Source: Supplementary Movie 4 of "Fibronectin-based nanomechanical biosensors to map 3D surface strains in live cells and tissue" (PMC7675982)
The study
The authors make a very thin (about 4 nm when dry) fluorescent mesh of the matrix protein fibronectin, lay it on the free upper surface of cells or tissues, and use the movement of its lines and crossing points to measure surface strain. They test it on elastic strips, muscle cells, cardiomyocytes and Drosophila ovarioles.

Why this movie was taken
It belongs to the test of the mesh on a cultured monolayer of human stem cell-derived cardiomyocytes (HES3 embryonic stem cells in the text; a figure legend says iPSC-derived). Red is the Alexa-555 fibronectin mesh, designed as a square lattice with lines 10 µm wide and 100 µm spacing. Green is a calcium indicator dye loaded into the cells (Fluo-4 in the legend, Cal 520 AM in the methods), brighter when calcium rises. Single merged view, wide-field fluorescence; the printed clock runs from 0.0 to 9.3 s over 94 frames, about 0.1 s apart. Scale bar 100 µm. Whether the cells are electrically paced here is not stated.

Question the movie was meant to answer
What do the mesh and the calcium signal each do over time, where in the field, and how do they compare?

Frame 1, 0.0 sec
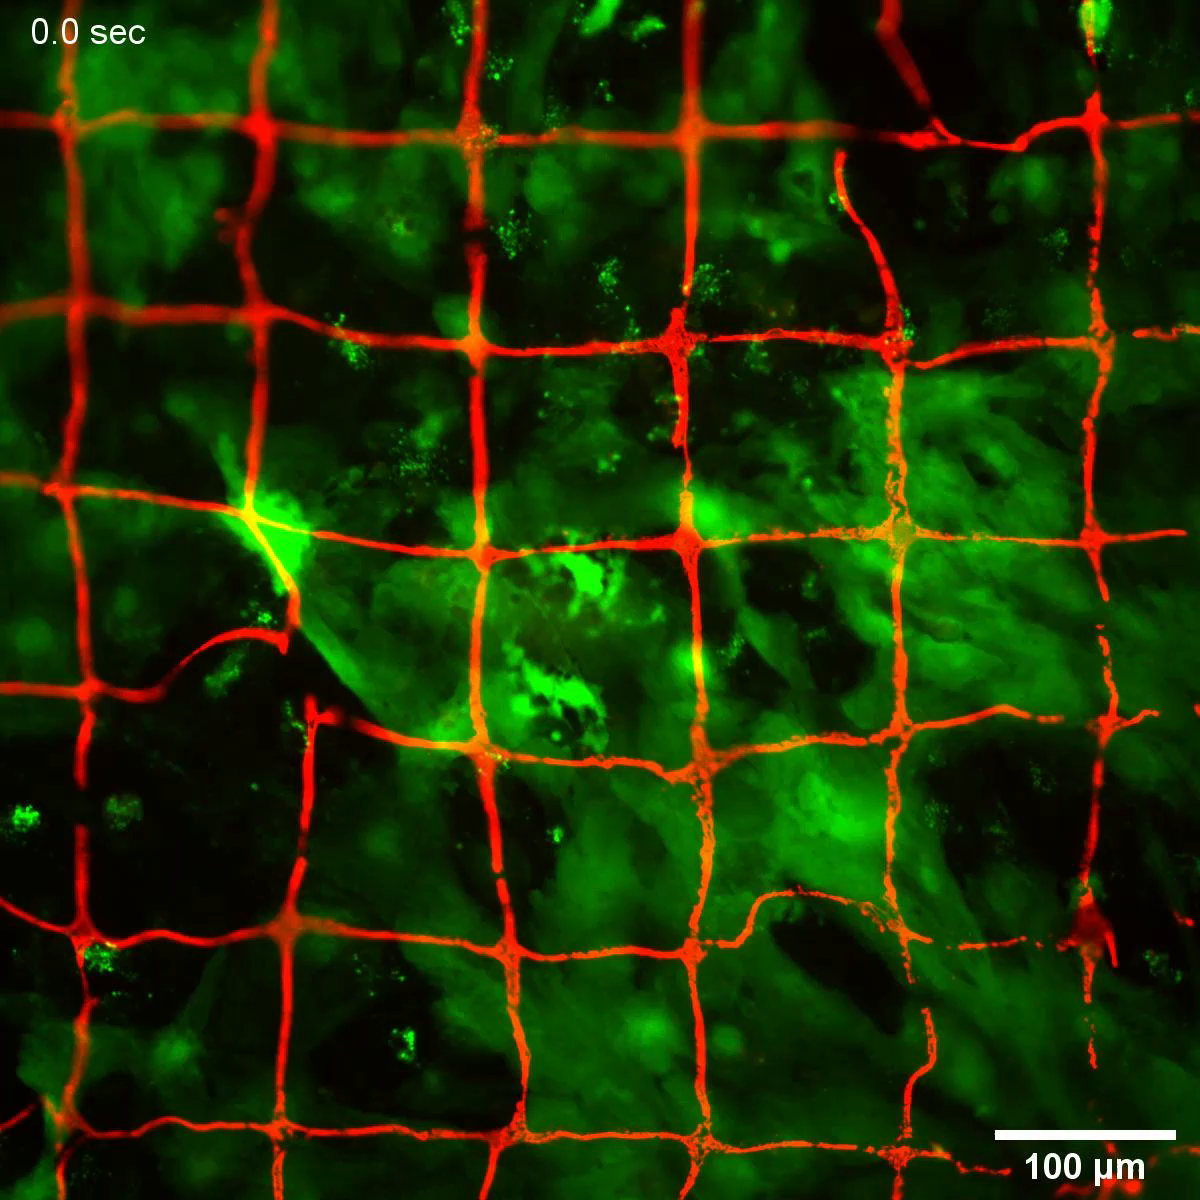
This is a sheet of human stem cell-derived cardiomyocytes carrying a fibronectin mesh on its free surface. In cardiomyocytes generally, an action potential opens L-type calcium channels, the entering calcium triggers further release from the sarcoplasmic reticulum, and calcium binding to troponin C lets myosin pull on actin. Gap junctions pass excitation from cell to cell, and relaxation follows as pumps and exchangers clear the calcium. The indicator therefore reports the trigger, while the attached mesh should report the resulting surface strain, including passive stretch of cells pulled by their neighbours.

In this frame, broad groups of cells on the right and lower centre show moderate, diffuse calcium signal, alongside dim gaps where cells may be absent, poorly loaded or low in calcium. Without a baseline, I cannot tell rest from the middle of a transient. The spindle-shaped cell at a left-hand mesh crossing is much brighter, from either high calcium or heavy dye loading; the ragged, intense clumps are probably dead or damaged cells. The mesh is mostly continuous but already bent, with broken segments and loose ends. Those distortions predate the recording, so beat strain must be read as movement relative to a relaxed frame, and free ends may not follow the cells faithfully.

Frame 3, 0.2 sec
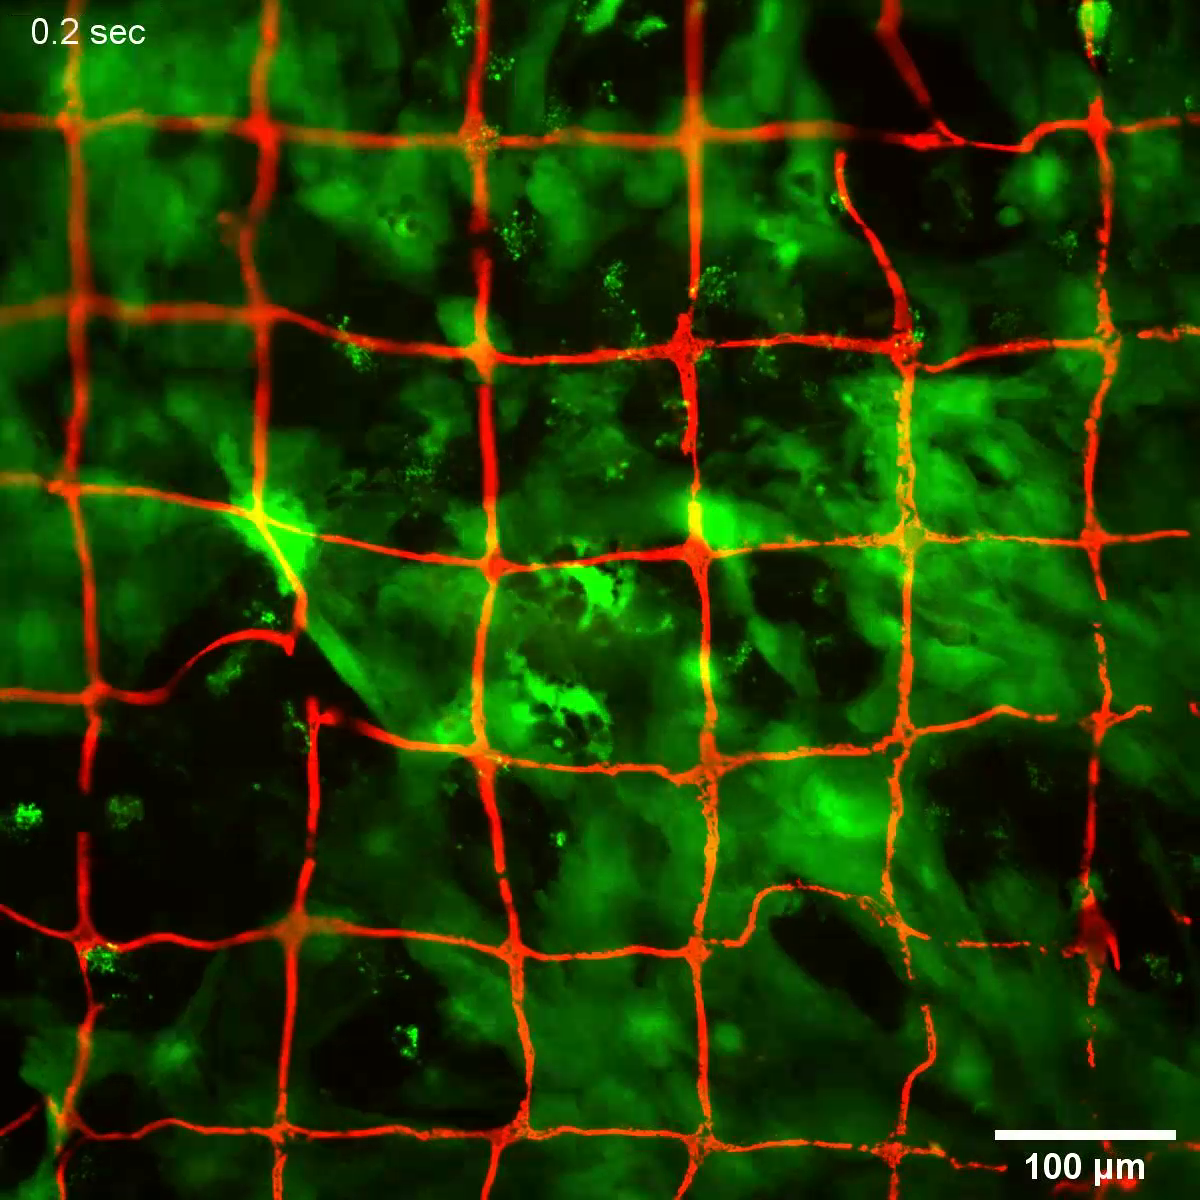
The sheet has fired, and its cells are now contracting. Calcium does not rise everywhere at once: the lower group was already bright at 0.0 s and gains little (under 10%), while the upper and left-hand cells brighten by a third to three quarters, mostly by 0.1 s. Excitation therefore probably reached the lower tissue first. The first frame caught the lower cells late in their upstroke and the upper ones near rest, and cells lighting up at the edge of the upper-right gap show that some dim areas held live cells.

Debris riding on the central cells, seen in the calcium channel, completes about 90% of its shift by 0.1 s, whereas the mesh on the same tissue is only about halfway. The two channels were evidently not captured at the same instants, so the calcium-to-mesh delay cannot be read directly.

The tissue shortens unevenly. Central crossings shift roughly 4–8 µm toward the lower right, the crossing on the spindle-shaped cell about 5 µm toward the centre, and most bottom crossings only 1–2 µm, with the rightmost moving about 3 µm the opposite way. Mesh spacing narrows by about 5% across the right-hand cells but lengthens by 2–3% between the upper two rows at centre, where the cells are probably stretched by neighbours that fired earlier. Local calcium brightness thus does not predict local strain.

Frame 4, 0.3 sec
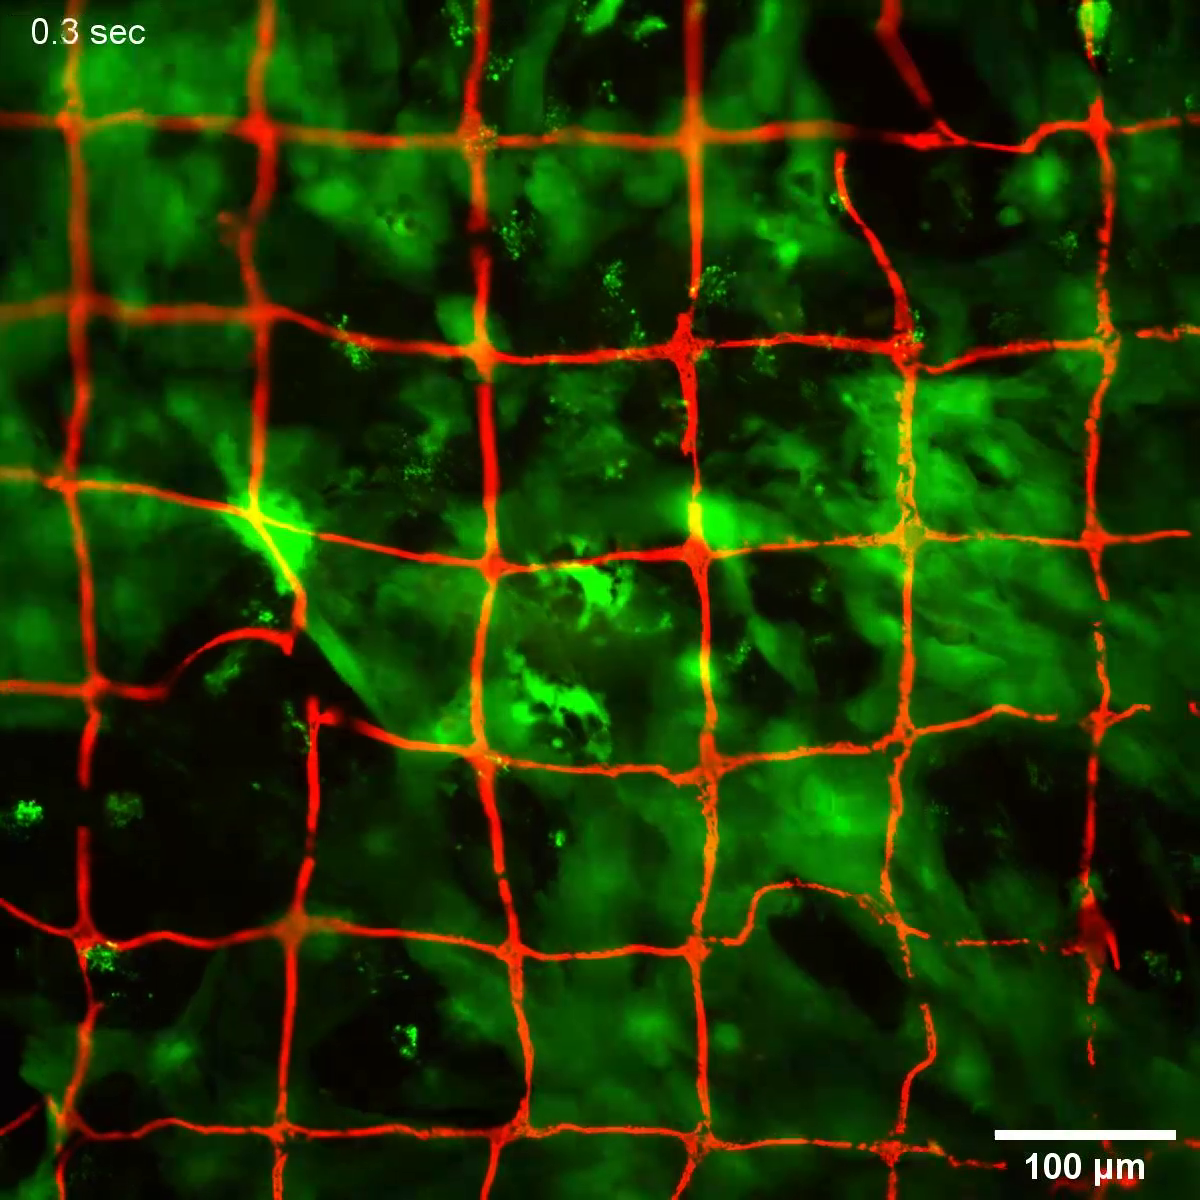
The sheet is near the peak of its beat, with the calcium trigger already fading while much of the tissue still holds its shortening. The indicator drops about 13% in the bright group below and to the right of the intense clumps but only about 5% in the upper cells, so the lower tissue, which was bright first, also declines first. Debris on the central cells, recorded in the same channel as the calcium, stays within about 1 µm of its full shift, and the central mesh crossings stay almost where they were. This fits calcium passing its peak as crossbridges still bear force.

The left side behaves differently. The crossing on the spindle-shaped cell moves back about 2 µm, lengthening the span to the stationary centre by roughly 1.5%, while the outermost left crossings swing upward by 2–3.5 µm. The upper of these goes about 3 µm past its starting position and the mesh segment above it shortens by about 3%. That is more than a recoil: the upper-left cells, still close to their calcium peak, are probably now shortening themselves and pulling these crossings up. Motion is therefore out of step across the sheet, as the calcium was.

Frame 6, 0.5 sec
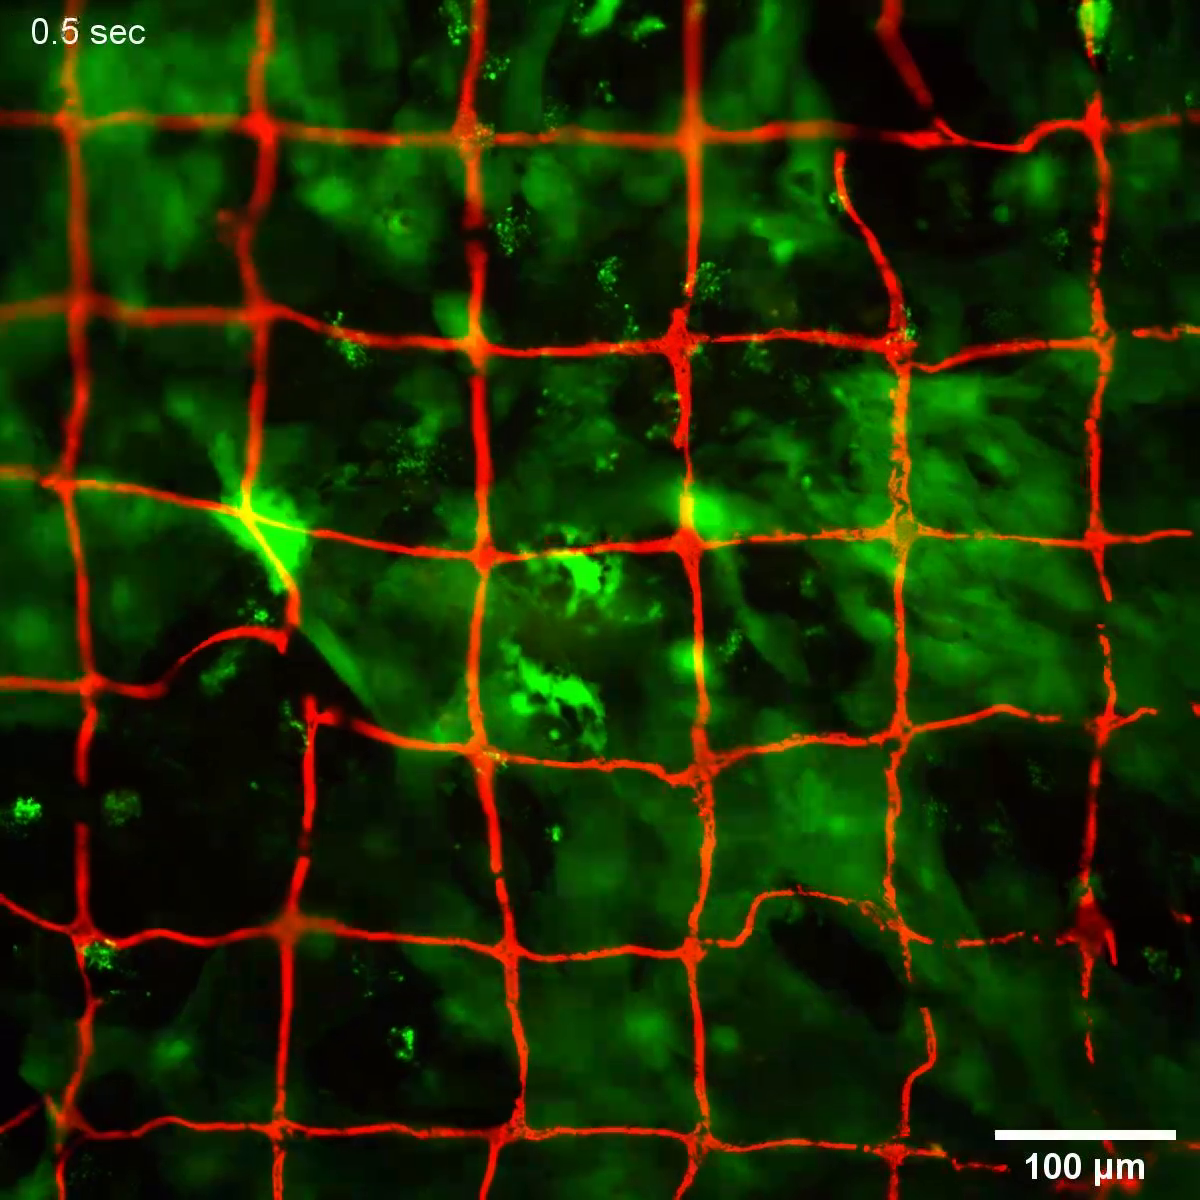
The sheet is now relaxing, after calcium has already been falling. The indicator in the lower group is almost back to its minimum, while the upper cells and the live cell beside the upper-right gap are dimming but still about a third to a half above theirs. In the calcium channel, debris on the central cells loses half its shift by 0.4 s and nearly all by 0.5 s, trailing the local fall in calcium; this fits pumps and exchangers clearing calcium before crossbridges finish detaching. The central mesh crossings recoil about 4–7 µm up and to the left, reversing the contraction.

Right-hand cells relengthen by about 5% between the two rightmost mesh columns, as the inner crossing retreats and the far-right one moves about 1.5 µm outward. At centre, the span between the upper two rows shortens by about 2–3%, as expected if those cells had been passively stretched and are now unloaded. The upper-left segment, by contrast, is still about 3% short and the crossing below it still about 3.5 µm above its starting position, so late shortening there persists after the centre has let go.

The body of the spindle-shaped cell stays bright as its neighbours fade, but its signal is saturated, so a calcium change could be hidden.

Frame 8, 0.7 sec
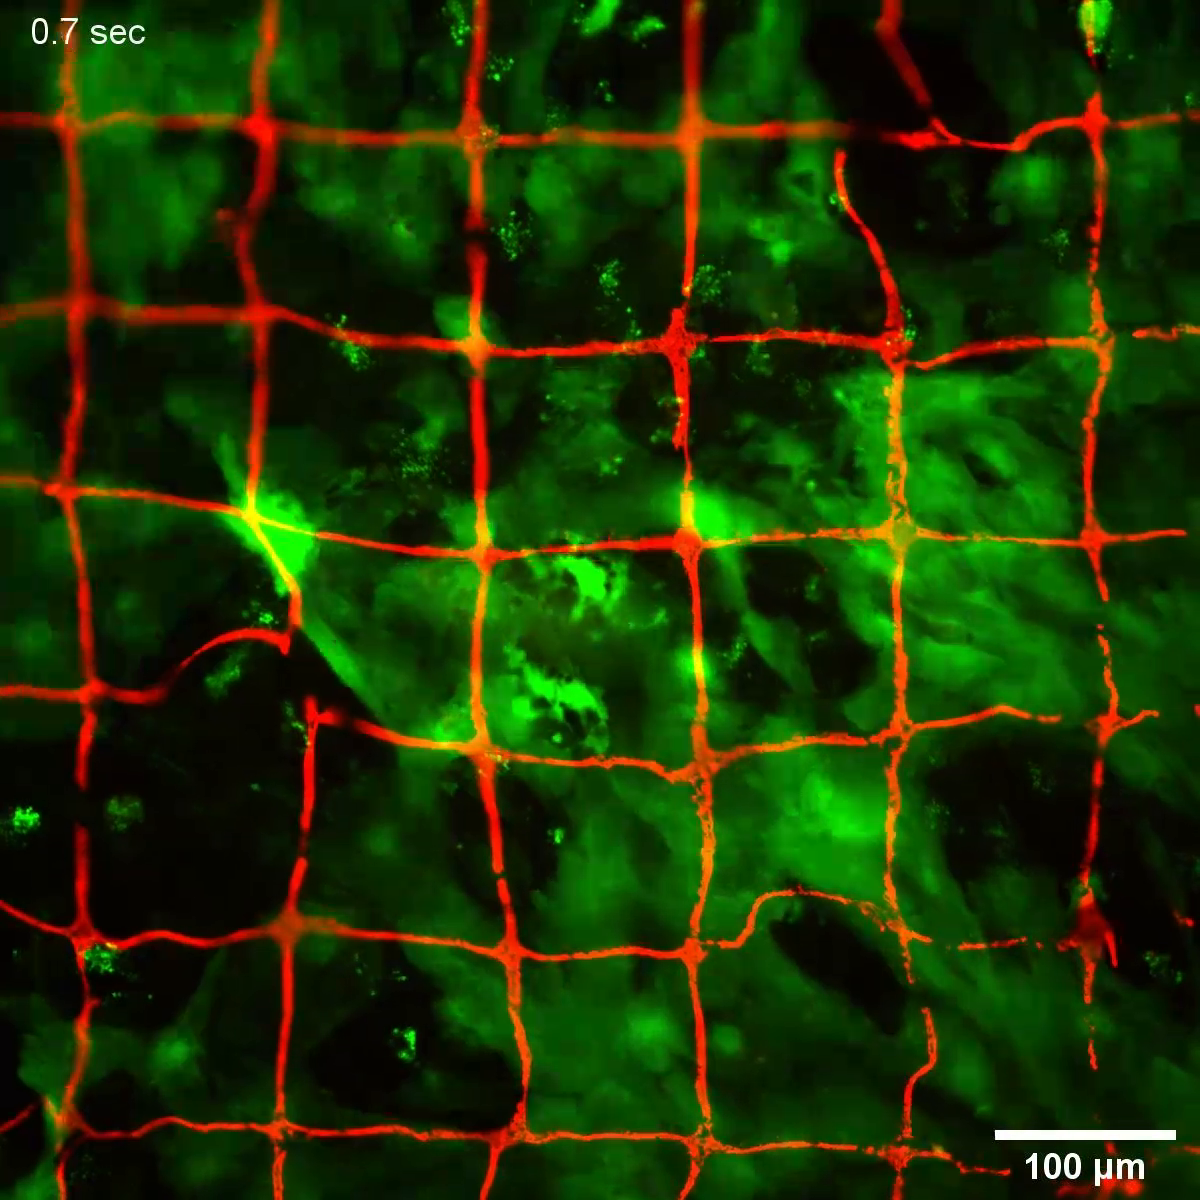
The lower and right-hand tissue is starting its next beat, with calcium released again. Its indicator signal stays low through 0.6 s, then jumps at 0.7 s, most clearly in the cells below and to the right of the intense clumps, beside the right-hand mesh columns and next to the upper-right gap. The upper-left and left-hand cells have not brightened yet, so excitation again seems to reach them last. Brightness in the lower group nearly matches 0.0 s, so the cycle lasts a little under 0.7 s, or about 90 beats per minute, but one interval cannot establish a rhythm or show whether it is paced.

The central mesh crossings shift only 1–2 µm and look almost relaxed. Debris on the same cells in the calcium channel has, however, already made nearly half of its contraction shift, again because the two channels are out of register in time. The left side moves about 3–4 µm, mainly downward. The upper of its outer crossings simply returns to rest, whereas the lower one passes about 2 µm beyond it, probably because the early-firing tissue is starting to pull on it.

The saturated body of the spindle-shaped cell cannot show this calcium rise, but the tapering process next to it brightens by about 40%, in step with the neighbouring cells. If the process belongs to that cell, it is coupled to the sheet.

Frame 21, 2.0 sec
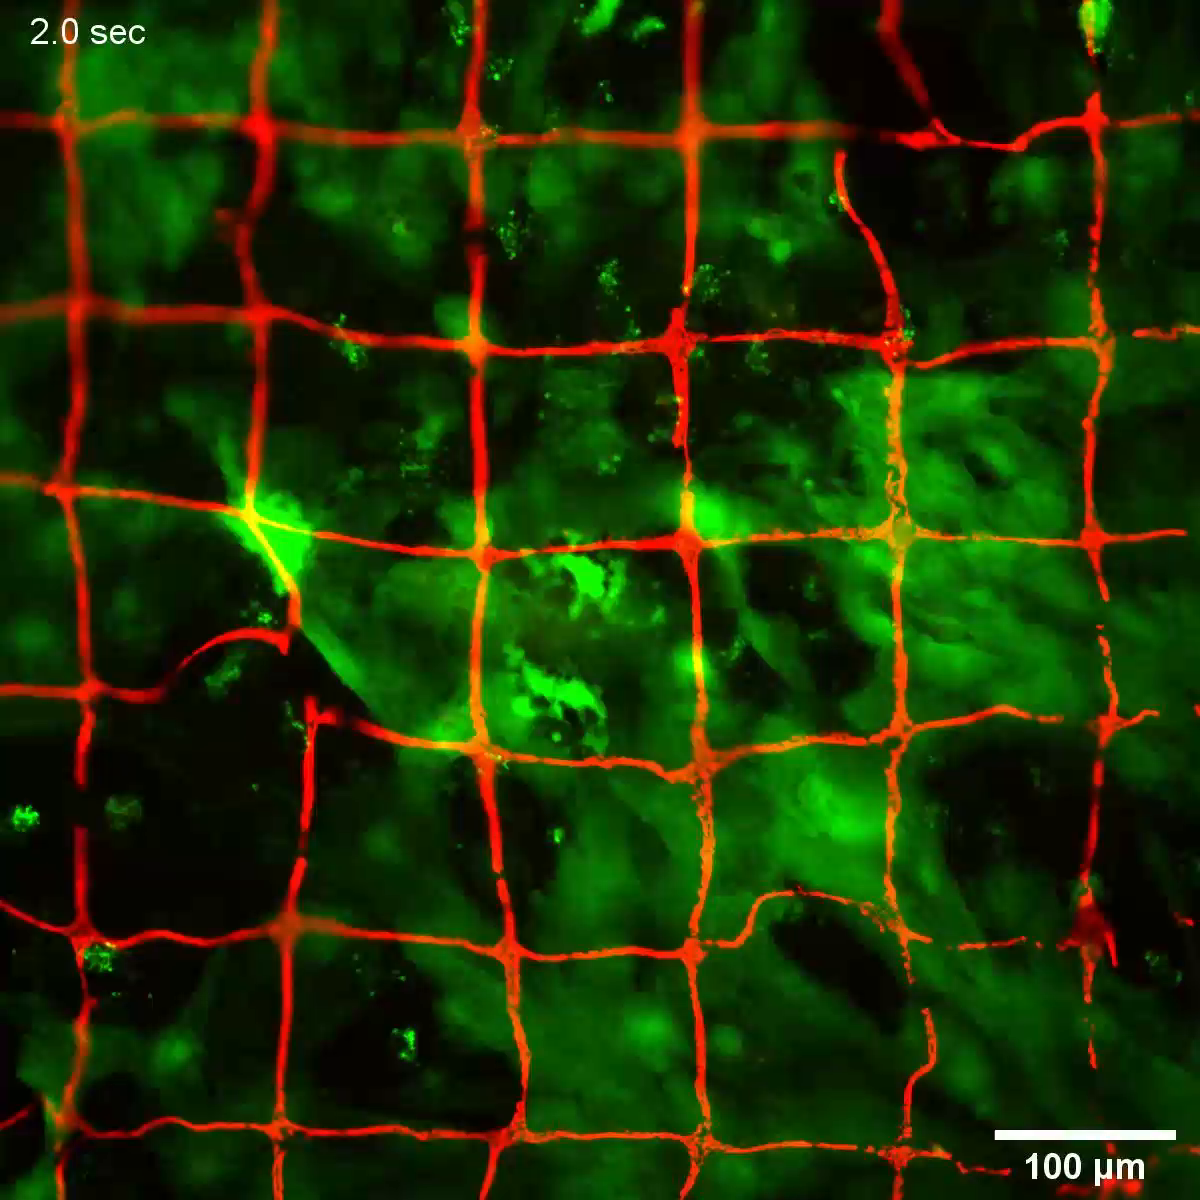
The sheet is beating regularly and comes back to almost the same state each time. In the lower group the indicator rises again by 1.3–1.4 s and once more by 2.0 s, so upstrokes lie about 0.66 s apart, or about 90 beats per minute. That steadiness fits either a stable pacemaker focus or pacing.

The intervening beat repeats the spatial order: the lower and right-hand cells are bright at 1.4 s, when the upper-left and left-hand cells are still at baseline; those brighten only by 1.5 s. Debris on the central cells has already moved about three quarters of its way at 1.4 s, while the mesh above it has barely started and shifts about 6 µm to the lower right by 1.5 s. The mesh thus still trails the calcium channel by 0.05–0.08 s, a recording offset rather than a coupling delay. The mesh holds most of its shortening through 1.7 s, then recoils by 1.9 s.

At 2.0 s the crossings match their 0.7 s positions to within about 1 µm, so the mesh shows no detectable slip or lasting tissue strain. The weaker indicator now, especially beside the upper-right gap, probably means an earlier point in the upstroke. The left side also returns to its starting position after its late upward excursion, as it did in the first beat.

